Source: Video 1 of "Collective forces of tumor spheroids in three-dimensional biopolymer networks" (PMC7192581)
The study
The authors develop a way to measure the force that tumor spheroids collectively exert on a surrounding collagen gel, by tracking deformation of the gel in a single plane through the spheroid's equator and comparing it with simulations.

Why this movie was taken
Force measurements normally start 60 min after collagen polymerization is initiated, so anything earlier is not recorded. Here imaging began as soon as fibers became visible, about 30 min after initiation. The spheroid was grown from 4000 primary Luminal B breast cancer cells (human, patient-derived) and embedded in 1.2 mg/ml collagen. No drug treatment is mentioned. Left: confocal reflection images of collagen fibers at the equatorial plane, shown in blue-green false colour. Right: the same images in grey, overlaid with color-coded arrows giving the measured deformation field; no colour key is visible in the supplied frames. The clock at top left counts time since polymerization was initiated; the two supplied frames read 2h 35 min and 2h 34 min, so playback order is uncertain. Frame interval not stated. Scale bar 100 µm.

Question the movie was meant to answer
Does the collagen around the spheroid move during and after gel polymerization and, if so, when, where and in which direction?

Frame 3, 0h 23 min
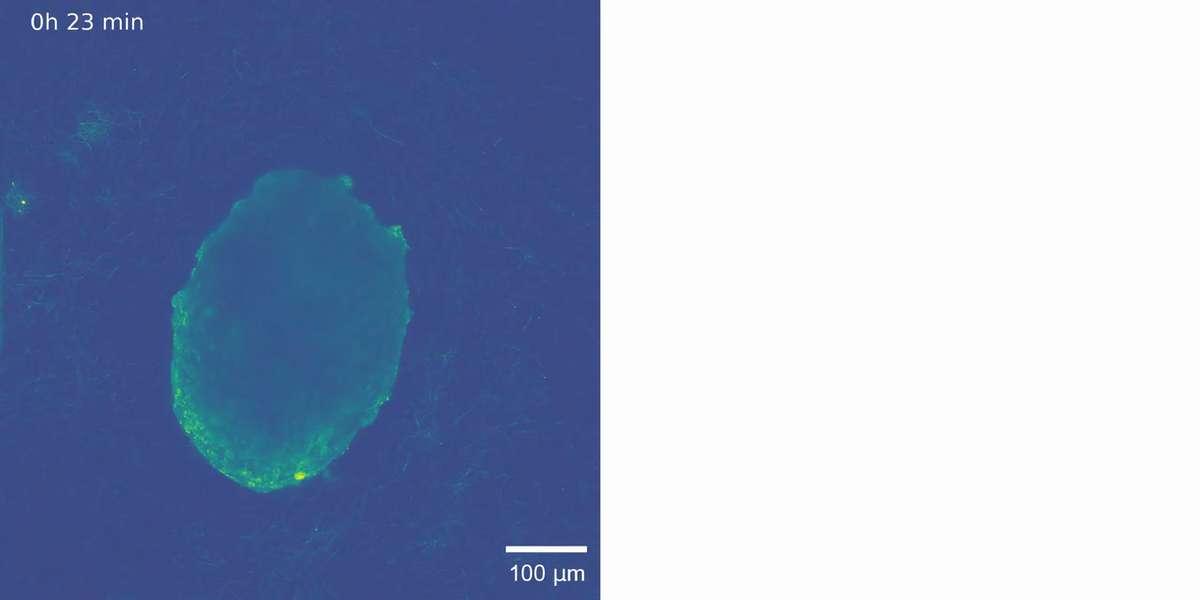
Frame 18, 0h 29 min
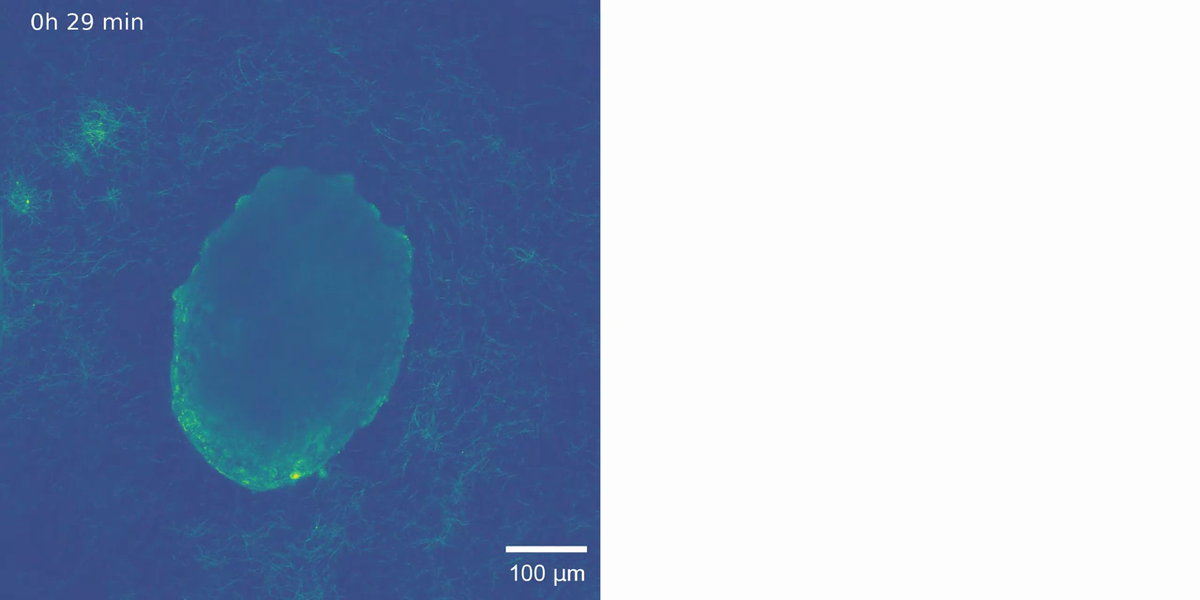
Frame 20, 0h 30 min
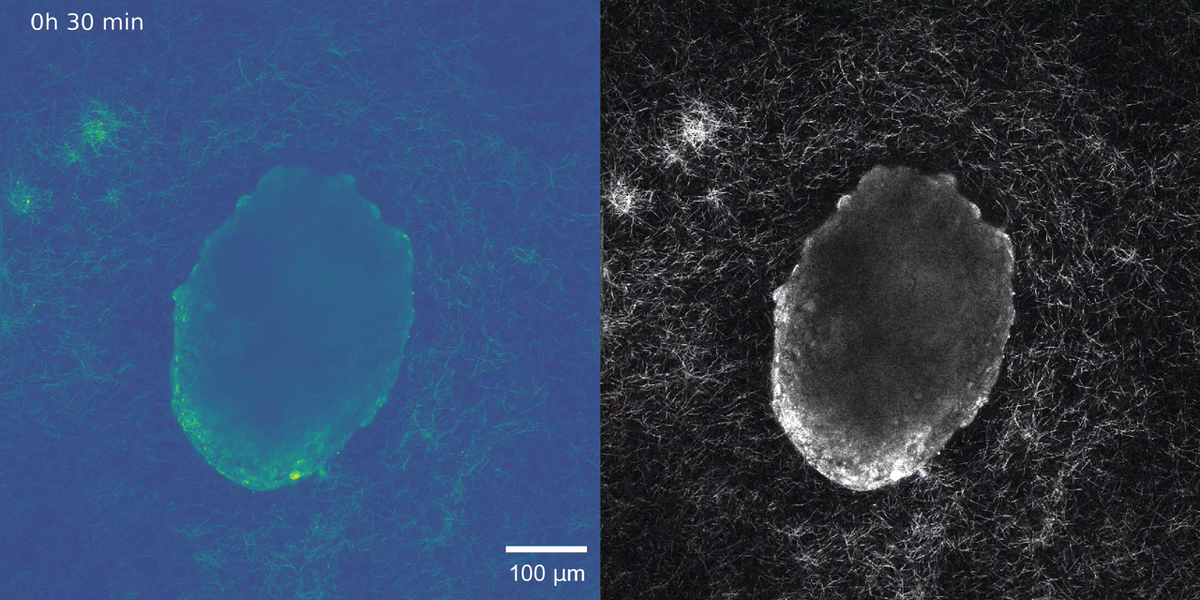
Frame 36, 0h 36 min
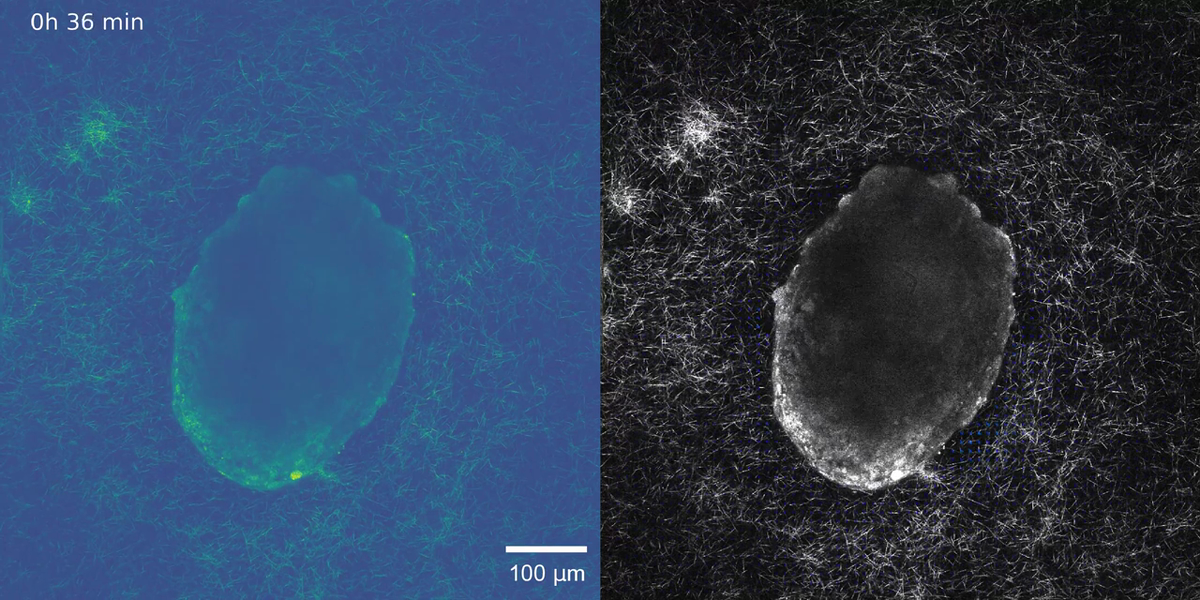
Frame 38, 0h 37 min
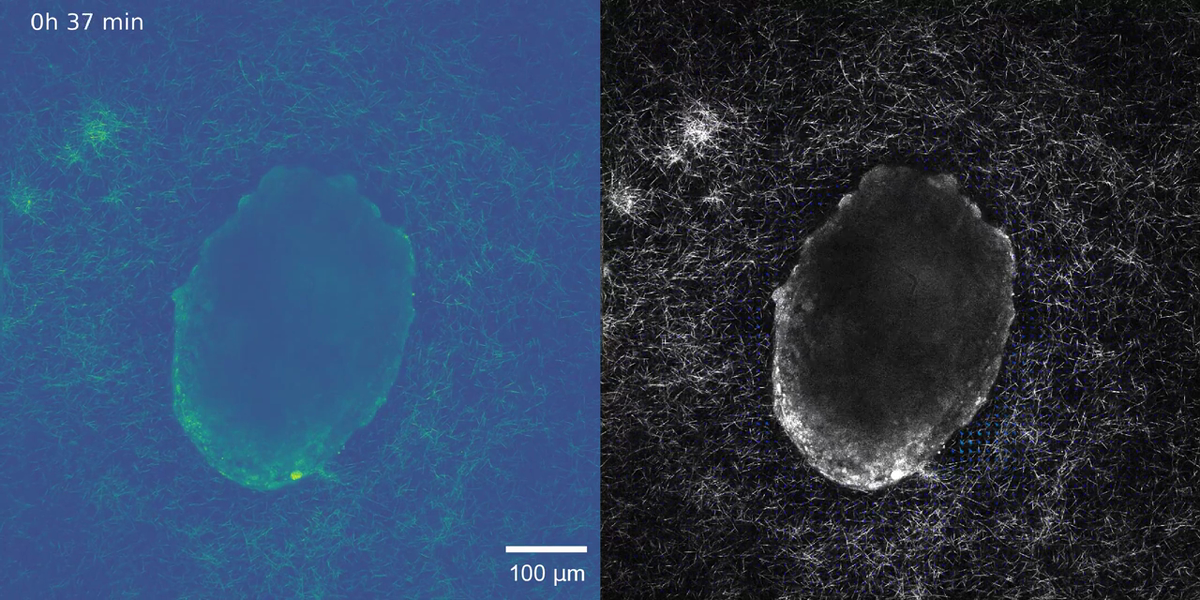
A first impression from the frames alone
A 13% loss of cross-section would mean nearly a fifth of the volume if shrinkage is isotropic. Seen: the outline shortens and narrows, losing about 13% of its area in about two hours, mostly after 40 min. Calculation: isotropic shrinkage with that area loss removes about 19% of the volume. Inference: this is large for a dense aggregate held only by surface tension. It could mean expulsion of interstitial fluid, closure of gaps between cells, osmotic water loss after embedding, or conversion of width into height so that volume is kept. A plane sliding off the equator is the main technical alternative. Any of these changes how gel motion is read, because a shrinking inclusion bonded to the gel displaces collagen in addition to active hauling of fibers.

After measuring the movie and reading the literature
Tumor cell ball's slice shrinks; volume loss unproven
In one film, the imaged slice through a ball of breast cancer cells loses about 13% of its area in two hours, but its height was never imaged, the image plane seems to have shifted, and none of four comparison films shows a similar loss, so losing a fifth of its volume is not established.

A compact ball of primary Luminal B breast cancer cells sits in collagen that is still setting. The first reader saw its outline shrink by about 13% and noted that equal shrinkage in all directions would remove a fifth of the volume. The test that claim needs, the ball's height, cannot be run: there is one optical plane. The repeat test came out against it, in 0 of 4 measurable movies.

In this one spheroid the outline does shrink. Area falls from 94,000 to 81,500 µm²; methods range from 10.5 to 14%, and almost all of it comes after 40 min. The curve is smooth, and artificial shrinkage is recovered with a slight underestimate. The long axis loses 5.5%, the short axis 8.4%, so shrinkage is uneven.

A fixed plane should keep showing the same fibers as they are drawn inward. Instead, in about 24 minutes after the first hour (frames 100-160) the pattern is mostly replaced, even 150 µm away, and local stretch or rotation does not recover it. I infer vertical motion between gel and plane, of unknown distance. Loss is fastest around then, which favors slip. Early on, growing fibers also change the pattern.

Slip probably does not explain everything. Late on, the pattern is largely stable, though less so beside the spheroid, and the section still loses 4.7%. Loss rate hardly follows pattern loss (r = 0.19), a weak test. I favor some real in-plane contraction plus an unknown slip contribution; the cause is untested.

In brightfield, another Luminal B spheroid's shadow grows 4% over 2.5 h; triple-negative, A172 and U87 spheroids change by -2, +2 and +9%. These films start after polymerization and show projected shadows, so they are imperfect controls.

That a shrinking inclusion displaces the gel is only partly right. Collagen 25 µm outside the surface moves in 18 µm while the edge retreats 11 µm, so collagen approaches the surface, as pulling would produce. Late on the two rates are closer.

The source paper uses this movie for pressure against time and models a contracting sphere; the passages read report no spheroid size change. PMC11069407 reports that control glioma spheroids in collagen lose cross-sectional area, with an example radius falling from 223 to 211 µm, and reads it as a modest volume decrease. The phenomenon and the inference are in print. What is left is one faster example in another cell type, seen through a moving plane. Z-stacks of a membrane-labelled spheroid from the first half hour would settle it.

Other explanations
1. Plane sliding off the equator explains most of the loss: about 28%. For: fiber turnover near and far; fastest loss overlaps the turnover; the other Luminal B spheroid's shadow does not shrink, a check. Against: loss continues while the pattern is largely stable; smooth, weak coupling to decorrelation, a check. A spheroid moving vertically relative to the gel is not excluded.

2. Volume-conserving shape change (width into height) as the main cause: about 10%. For: unequal axis shrinkage, a check. Against: gaining height at constant volume should also shrink the shadow seen from above, and Video 12's shadow grew, a check. No height data.

3. True volume loss near a fifth, by fluid expulsion, gap closure or osmotic loss: about 5%. For: spheroids in comparable collagen are reported to lose area, PMC11069407. Against: 0 of 4 movies repeat it; no third dimension.

4. Segmentation, display or fading artefact for the whole effect: about 2%. Against: overlays follow the edge, synthetic control, forward and backward runs agree on sign.

5. As a reading of the gel motion, a shrinking bonded inclusion alone is not supported: gel 25 µm out moves 18.4 µm while the edge retreats 11.1 µm, consistent with collagen drawn toward the surface. A halo seen by eye in early frames appears to close, not measured. After frame 160 the two rates are closer (about 5.9 against 4.6 px), so a bonded contribution is possible late.

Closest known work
PMC11069407 (opened), GL261 glioma spheroids in 1 mg/ml collagen: in controls 'the overall cross-sectional area of the spheroid decreases, suggesting a modest decrease in the volume'. The example radius falls from 223 to 211 µm (about 10% of area), with images at 0 and 440 min; surface tension, solvent flow and cell-matrix pull are modelled. Same: area loss of similar size, same volume inference, gel drawn inward before invasion. Differs: glioma rather than human Luminal B, the example spans a longer time, and it is not described as imaged from the moment fibers form. What is left as new: only one faster example in another cell type, with a moving plane.

PMC4896628 (opened), CT26 spheroids: collagen contracts toward the spheroid early, but spheroid size increases.

PMC11078555 (opened): tissue surface tension compacts breast cell aggregates on collagen; no early area loss found in the passages read.

PMC7854660 (opened): 3D optical coherence imaging of collagen contraction around spheroids; no early spheroid volume loss in the passages read.

PMC7192581 is the source.

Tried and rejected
The first segmentation missed the spheroid's top because the search radius was too small; discarded and redone. Fiber persistence was meant to rule out plane slip but came out against that before about 1h30. Local strain and rotation as the cause of fiber decorrelation: tested and rejected. A focus jump as the cause of the area loss: no step found, though gradual slip is not excluded. Video 9 segmentation returned nothing and counts neither way. Searches on shrinkage, traction, fluid expulsion, osmotic loss and myosin gave no closer paper than PMC11069407.

